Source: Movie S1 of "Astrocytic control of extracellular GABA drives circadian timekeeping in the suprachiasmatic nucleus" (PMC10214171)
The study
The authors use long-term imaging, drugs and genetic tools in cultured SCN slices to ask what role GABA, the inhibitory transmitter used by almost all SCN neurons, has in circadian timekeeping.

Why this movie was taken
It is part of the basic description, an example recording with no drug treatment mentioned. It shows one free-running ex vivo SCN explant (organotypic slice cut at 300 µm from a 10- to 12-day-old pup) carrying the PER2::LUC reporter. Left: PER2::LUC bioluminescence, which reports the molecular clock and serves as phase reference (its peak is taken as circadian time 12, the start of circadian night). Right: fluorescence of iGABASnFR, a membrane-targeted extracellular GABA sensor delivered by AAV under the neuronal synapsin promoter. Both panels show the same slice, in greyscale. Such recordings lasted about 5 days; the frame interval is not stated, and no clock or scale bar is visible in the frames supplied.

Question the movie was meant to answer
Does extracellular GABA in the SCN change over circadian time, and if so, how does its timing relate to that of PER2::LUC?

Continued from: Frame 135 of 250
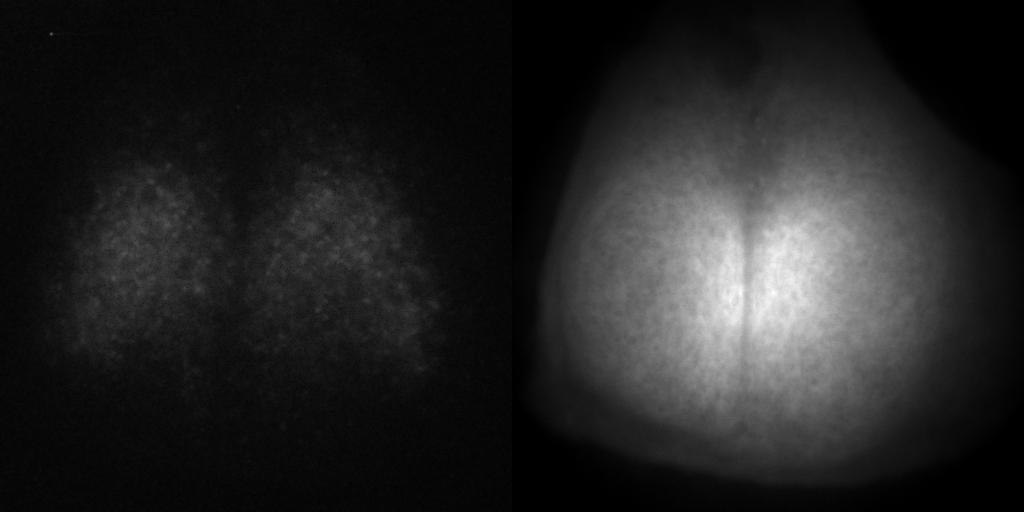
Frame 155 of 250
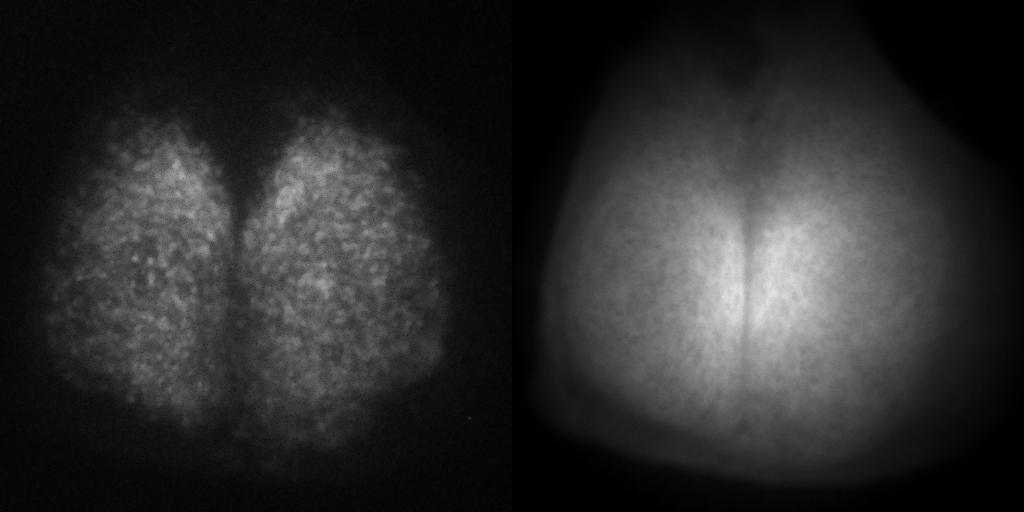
The clock cells cross a third PER2 trough within the recording, around frames 140 to 141, and enter a fourth cycle, reaching about CT7. Dorsomedial cells along the ventricle form the first band, faintly by frame 142 and clearly by 145 to 148, on schedule with earlier cycles. Ventral tissue away from the midline also begins brightening by 145 to 148, before both nuclei fill in at 152 to 155. Since ventral cells fade early too, they probably run two to three hours ahead of the central group. Scattered central cells, now clear in both nuclei, stand out through the trough and may be out of phase with their neighbours. CLOCK-BMAL1 has presumably resumed driving Per2 across the network.

iGABASnFR is brightest at the start, around frames 134 to 135, then dims by about 6% across both nuclei and reaches its low at about frame 155. Extracellular GABA therefore probably peaked about CT20, was already falling at the PER2 trough, and bottoms out near mid-day again. Falling GABA as neurons are known to become more active fits renewed uptake, still unmeasured here.

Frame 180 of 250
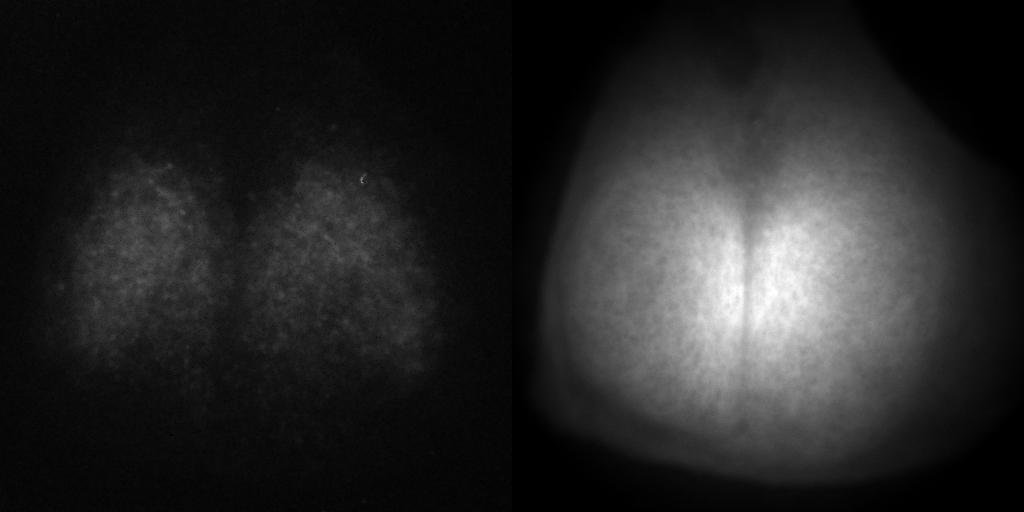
The clock network completes its fourth PER2 rise, peaks around frames 164 to 165 and reaches about CT19 to 20. Central and dorsolateral cells overtake the dorsomedial band between frames 160 and 163. By 167 the ventral cells and dorsal tips are already dimming, and the steepest loss comes around 173, consistent with PER2 degradation exceeding its repressed synthesis. In one nucleus the patch below the dorsolateral group is again dimmer at the peak and slightly early to fall, so lower PER2 with a small timing difference is probably a stable local property. The scattered central cells that stood out near the trough no longer do so during this fall; that is not what late-running cells would do, so an earlier phase is more likely.

iGABASnFR starts at its low, rises slowly from about frame 157, climbs fastest at about frame 165, together with the PER2 peak, then levels off from about 170 and ends some 13% above frame 155. Extracellular GABA therefore probably left its mid-day low, surged around CT12 and reached its night-time plateau for a fourth time, as expected if clearance weakens while firing declines, though altered release remains possible.

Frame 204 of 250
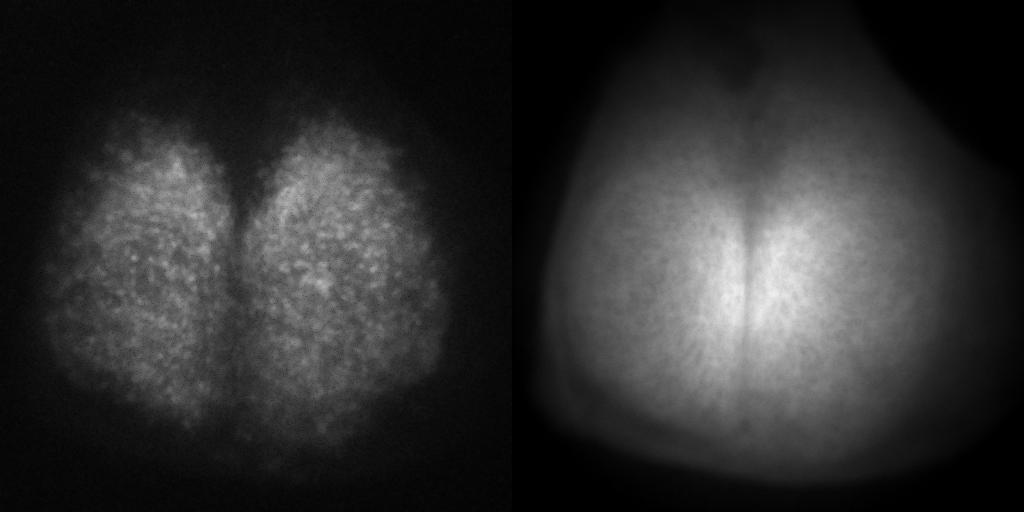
The clock cells pass a fourth PER2 trough around frame 188 and start a fifth cycle, reaching about CT8. Cells along the dorsomedial ventricle form a distinct band by frame 192, some 47 frames after the same stage last cycle. Both nuclei then fill in by 200 to 204, leaving the ventral midline dim. CLOCK-BMAL1 has presumably restarted Per2 on schedule, so the network is still holding its period without external cues.

The scattered central cells become distinct by frame 188, when the ventricular band is barely visible. They stand out most against their neighbours around frames 190 to 196 and keep brightening, with a cluster in one nucleus still evident at 204. Since they stand out on the rise but not on the previous fall, an earlier phase looks more likely than a late one.

iGABASnFR is brightest at the start, around frames 180 to 181, and dims by about 5% across both nuclei, reaching its low near frame 202. Extracellular GABA therefore probably peaked about CT20, well before the PER2 trough, and fell through late night and morning to a mid-day low, consistent with clearance outpacing release.

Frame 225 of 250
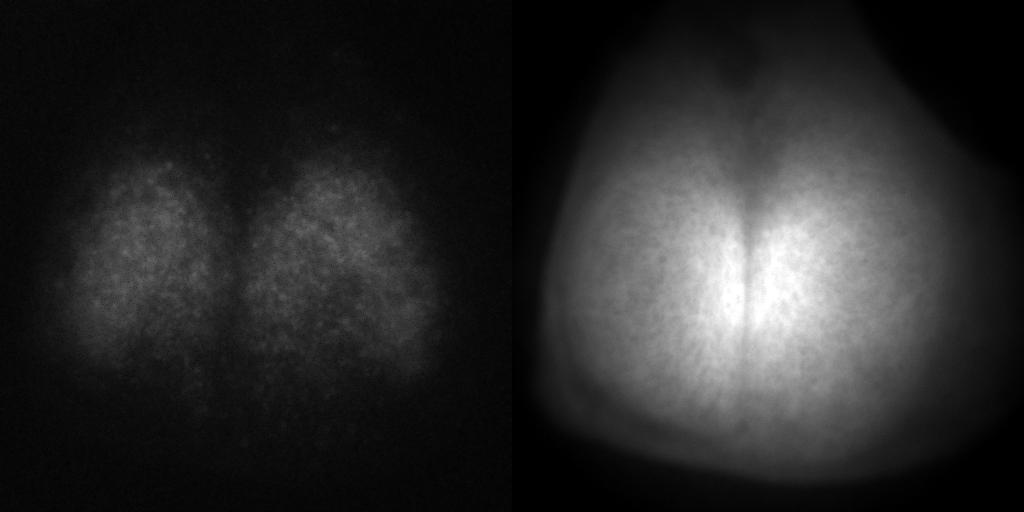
The clock network passes its fifth PER2 peak, around frame 212 and again about 47 frames after the last, and reaches about CT18 to 19. Ventral cells and dorsal tips are already fading by 215 while central and dorsolateral cells hold their PER2. The steepest loss comes around 220, presumably as degradation outruns repressed synthesis. The patch below the dorsolateral group in one nucleus is dimmer by 211 and stays so, a fifth-cycle sign that its cells hold less PER2. The bright central cluster is overtaken by dorsolateral cells by 211 and blends into its neighbours by 221, which fits an early phase, though high PER2 expression could contribute.

iGABASnFR brightens from about frame 205, fastest around 212 as PER2 peaks, then levels off from about 217 and ends some 12% above frame 204. Extracellular GABA therefore probably began to climb in the afternoon, surged around CT12 and is now on its night-time plateau while PER2 falls. Such regular timing suggests that the clock gates the balance of release and uptake, though not which of them it controls.

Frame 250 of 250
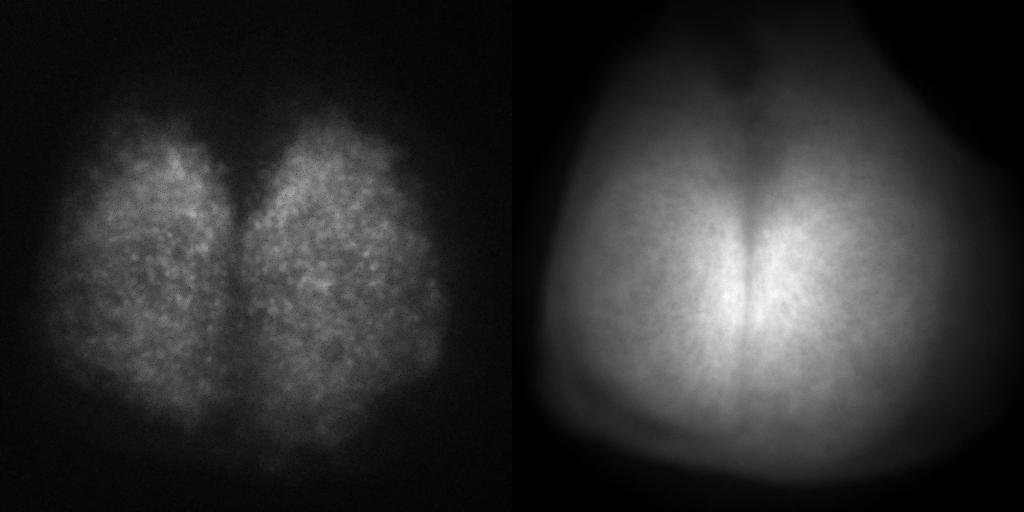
The clock network passes its fifth PER2 trough of the recording, around frame 235, and starts a sixth rise, ending near CT7. CLOCK-BMAL1 has presumably escaped PER-CRY repression again. The dorsomedial ventricular band is faint at frame 237 and distinct by 240 to 242, then both nuclei fill in by 250 with the ventral midline still dim. Scattered central cells in both nuclei sharpen between 233 and 237, at least as early as the band, supporting an early phase over leftover PER2.

iGABASnFR is brightest around frames 225 to 229, then dims by about 6% across both nuclei, so it is already falling when PER2 is at its trough. Extracellular GABA therefore probably cycles with the clock, low around mid-day, rising steeply as PER2 peaks, and high through the night until about CT20. It peaks some hours after PER2 and turns down before PER2 turns up, so it is closer to the inverse of the known daytime rhythm of neuronal activity than to that of PER2. Clock-controlled uptake is a plausible cause. Blocking transporters would test this, and a GABA-insensitive sensor would exclude rhythmic expression or pH effects.

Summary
SCN cells keep time through CLOCK-BMAL1-driven Per/Cry transcription and delayed PER-CRY repression; network coupling aligns them. Taking one cycle as about 24 hours, the roughly 47-frame PER2 period gives about half an hour per frame, so the movie covers just over five days.

The recording opens near CT0. PER2 peaks around frames 23, 70, 118, 165 and 212, with troughs around 46, 94, 141, 188 and 235, and is rising again at about CT7 in frame 250. Dorsomedial cells beside the ventricle and ventral cells lead, and central to dorsolateral cells peak about two to three hours later, in line with the dorsomedial-ventral-dorsolateral wave known in SCN slices (PMC7616557). The network holds its period and regional order without external cues, while peak PER2 signal falls by about a fifth over the recording.

iGABASnFR is lowest around CT6 to 7, rises fastest at about CT12, stays on a plateau through the night with its high near CT20, and falls from then until mid-day. Extracellular GABA probably reflects a clock-controlled balance of release and clearance. Because neurons are most active by day, when GABA is low, daytime uptake may outweigh release; the movie measures neither, but other work assigns the rhythm to the astrocytic clock acting through the GABA transporter GAT3 (PMC7616557).

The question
Yes: extracellular GABA appears to change over circadian time, high at night and low by day. It is not a mirror image of PER2. Its low comes about five hours before the PER2 peak, its steepest rise coincides with that peak, and its high comes about three hours before the PER2 trough. With the slow baseline rise removed, it peaks around CT18, some six to eight hours after PER2. Compare iGABASnFR at frames 40, 86, 134, 180 and 227 (high) with 13, 60, 107, 155 and 202 (low). Each rise is about 12 to 17% and each fall about 5%, because the baseline drifts upward; the cycle itself is near 10%.

The movie answers clearly that the sensor signal cycles and how it is timed, since five repeats rule out simple bleaching. It answers only partly for GABA itself: this is one slice without a GABA-insensitive control. In the paper's vehicle recording of another slice, the sensor has the same timing after PER2, and its low coincides with the peak of neuronal calcium, so the opposite partner of GABA is neuronal activity rather than PER2.

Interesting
1. PER2 peaks over a range of several hours across the nuclei, but iGABASnFR cycles with nearly one phase everywhere, even in sensor-bearing tissue around them. Its relative swing is roughly twice as large in the centre of the nuclei as dorsomedially. A shared, diffusing GABA pool or tissue-wide uptake could explain the common timing. Moderately sure; scattered light may hide small lags. Test with regional phase maps at higher optical resolution and local blockade of GABA transporters.

2. Scattered central cells sharpen near each PER2 trough, at least as early as the dorsomedial band, and blend in around the peak. The cells picked out in one trough stand out again in other cycles, so they are a stable set, yet they peak and fall with their neighbours in the raw signal. They may be an early-phase cell type blurred by surrounding light, or simply keep more PER2 at the trough. Modestly sure; test with single-cell phase analysis followed by staining for VIP, AVP or GRP.

3. The sensor's baseline drifts upward: its mid-day low rises by about 40% from the first cycle to the fifth, especially in absolute terms beside the midline. Accumulating sensor or slice flattening is likelier than rising GABA; the paper's clock-deficient, vehicle-treated slice also drifts upward, without a clear sustained daily cycle. Fairly sure of the drift, unsure of its cause; test with a GABA-insensitive sensor and a saturating GABA calibration at the start and end.

